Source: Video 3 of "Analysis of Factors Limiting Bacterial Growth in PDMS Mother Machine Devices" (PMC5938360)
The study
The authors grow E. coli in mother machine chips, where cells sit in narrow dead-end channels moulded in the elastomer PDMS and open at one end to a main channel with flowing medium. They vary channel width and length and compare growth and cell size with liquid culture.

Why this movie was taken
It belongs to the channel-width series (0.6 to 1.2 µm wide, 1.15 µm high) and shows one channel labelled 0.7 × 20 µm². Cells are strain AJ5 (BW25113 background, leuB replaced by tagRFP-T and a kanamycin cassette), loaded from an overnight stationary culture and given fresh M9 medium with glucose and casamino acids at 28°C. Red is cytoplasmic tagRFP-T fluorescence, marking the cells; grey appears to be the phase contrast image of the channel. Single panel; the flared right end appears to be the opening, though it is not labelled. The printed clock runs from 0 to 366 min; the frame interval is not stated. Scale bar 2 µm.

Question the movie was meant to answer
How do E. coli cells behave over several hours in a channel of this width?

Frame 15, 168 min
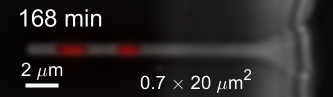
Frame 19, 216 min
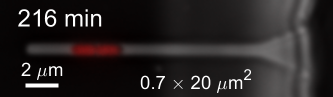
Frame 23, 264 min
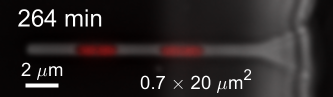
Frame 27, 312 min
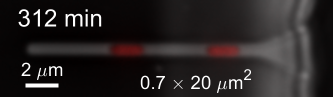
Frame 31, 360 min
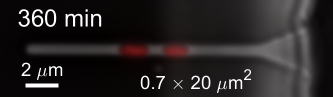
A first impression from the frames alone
The innermost cell grows with its inner, old pole held in place: a self-made 'mother cell' without contact with the dead end. Frames: between slides, the surviving cell lengthens while its inner pole stays within about 0.15 µm, at 168-192, 228-264, 288-312 and 324-366 min, at rest points about 1.9, 3, 5 and 5.6 µm from the closed end. Almost all elongation appears at the outer pole. Established: E. coli inserts wall along its side, so a rod with even friction and nothing behind it should push both poles apart about equally. Old-pole-biased adhesion has been reported in E. coli microcolonies. Inference: by single-file descent the held pole is the old pole, so it may adhere or wedge more strongly than the new pole. That would explain why the inner daughter stays while the outer one leaves, generation after generation, and the channel would be selecting the old-pole lineage by adhesion rather than by geometry. A steady outward drift that happened to cancel inward pole growth could look the same, but would have to match the growth rate in four separate periods.

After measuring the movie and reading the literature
Growing cell keeps its inner end nearly fixed
In one very narrow channel, the innermost remaining bacterium grew in four spells with its inward end almost still in mid-channel, but it also slid outward between spells, and the movie cannot show whether that end holds because it is the older one.

What cannot be shown comes first: the movie cannot tell whether the still end holds because it is old. In the inner cell the old pole always faces the closed end, and it is one lineage in one channel.

The observation itself is right. By 168 min the innermost cell has left the closed end by 1.9 um. I tracked both poles in red and again from phase edges, against a closed end stable to about 0.03 um. In 4 of 4 claimed spells the inner pole stays within about 0.12 um while the outer pole advances 0.4-0.8 um; even growth about the middle would have moved the inner pole 0.25-0.40 um inward. The hold is complete in two spells; in the other two about a fifth of the growth goes inward. Over 17 intervals there are 11 near-still steps and 6 slides, all slides outward.

It is not a general habit. In the same lineage at 72-156 min the inner pole moved outward in 7 of 7 intervals. It stayed still through 2 of 4 divisions. In those two, the inner daughter kept both ends in place while the sister leapt outward. The lone cell in Video 8 is held in 0 of 9 intervals, and in Videos 4 and 5 the innermost pole creeps inward. Those channels differ in width, coating or crowding, so they limit the claim rather than refute it.

A stronger grip toward the inner end is a fair inference for these four spells. Pole age is not supported: each outer sister carries its older pole outward, and that pole moved in 8 of 8 intervals, although old-pole adhesion is reported to mature within one cycle.

I favour stick-slip friction of a squeezed cell under an outward push. The paper says such cells are wider than the channel and that deformable open ends may drive them out. Near the slip limit, growth should show at the outward end whatever the pole's age. This is inference: no force was measured, no clear taper was seen, and a sister slid over wall where the inner cell later held. A steady drift that cancels inward growth fits the scatter equally well, and I give it about 10%.

The paper reports the outward loss and shows one frame of this movie for wall widening; I found no mention or plot of a held pole. Growth about one attached pole, with holds and slips, is known for E. coli on open surfaces (PMC5856753, opened). What is left as new is the setting alone. A cell loaded with its old pole facing the mouth would decide.

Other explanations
1. Old-pole adhesion (first reader), about 20%. For: shown for E. coli in microcolonies (PMC5856753). Its index A (0 even, 0.5 polar) would be about 0.57, 0.29, 0.28, 0.53 here (my calculation). The inner daughter is the one retained in 4 of 4 divisions, but single-file order would give that anyway. Against: pole age and closed-end side are fully confounded in every inner-cell frame. The outer sister's older pole is its outer one, and old-pole adhesion is reported to mature within one cycle, yet that pole moved out in 8 of 8 sister intervals, by 0.9-2.4 um per 12 min (the last, 6 min long, by 0.36 um). Inner poles in Videos 4, 5 and 8 are not held. BSA in the medium and weak adhesion per the source. Asymmetry is reported lower at 28C. Not excluded: links may simply fail under the outward push.
2. A sticky or rough patch unrelated to pole age, about 15%. For: discrete rest points. Against: four different rest points (1.9, 3.2, 5.2, 5.7 um), so it would have to be carried on the cell or occur several times on the wall.
3. Outward drift cancelling inward growth, about 10%. For: within holds, constant drift leaves the same scatter (0.042 vs 0.044 um), so the numbers do not exclude it. Against: two-class steps, and sisters moving much faster in the same channel.
4. Trapped fluid as a backstop: rejected by estimate only (about 1e-4 Pa; inference).
5. Artefact: rejected (red and phase agree, stable reference).

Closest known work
Nearest, opened: PMC5856753, Duvernoy 2018: isolated E. coli between agarose and glass grow off-centre because the old pole adheres more; adhesin mutants are less asymmetric; poles hold, then move abruptly. Same: growth about one near-fixed pole, hold and slip. Differs: open surface, pole age tested by ablation, no channel, no outward bias. Left as new: only the setting, a squeezed cell in a dead-end channel without touching its end, seen in one lineage, pole age untested.
Opened: PMC5938360 (source): same movie, outward loss and squeezing, no held pole.
Abstract only: PMC10718426, lineages expelled from open microchannels; PMC6274349, filamentous E. coli on adhesive surfaces under flow; PMC7576201, E. coli width in narrow channels. None of these abstracts describes a held pole.

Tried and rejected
Drift, registration or threshold artefact: not supported. Repeated frames: only the final one. Taper: no clear one before the flare (bins at 5.5-8 um contaminated by cells). Wider inner half: red width 0.58-0.64 um in both halves. Repetition in other movies: not found. Growth-cancelling drift: tested, not excluded by scatter.

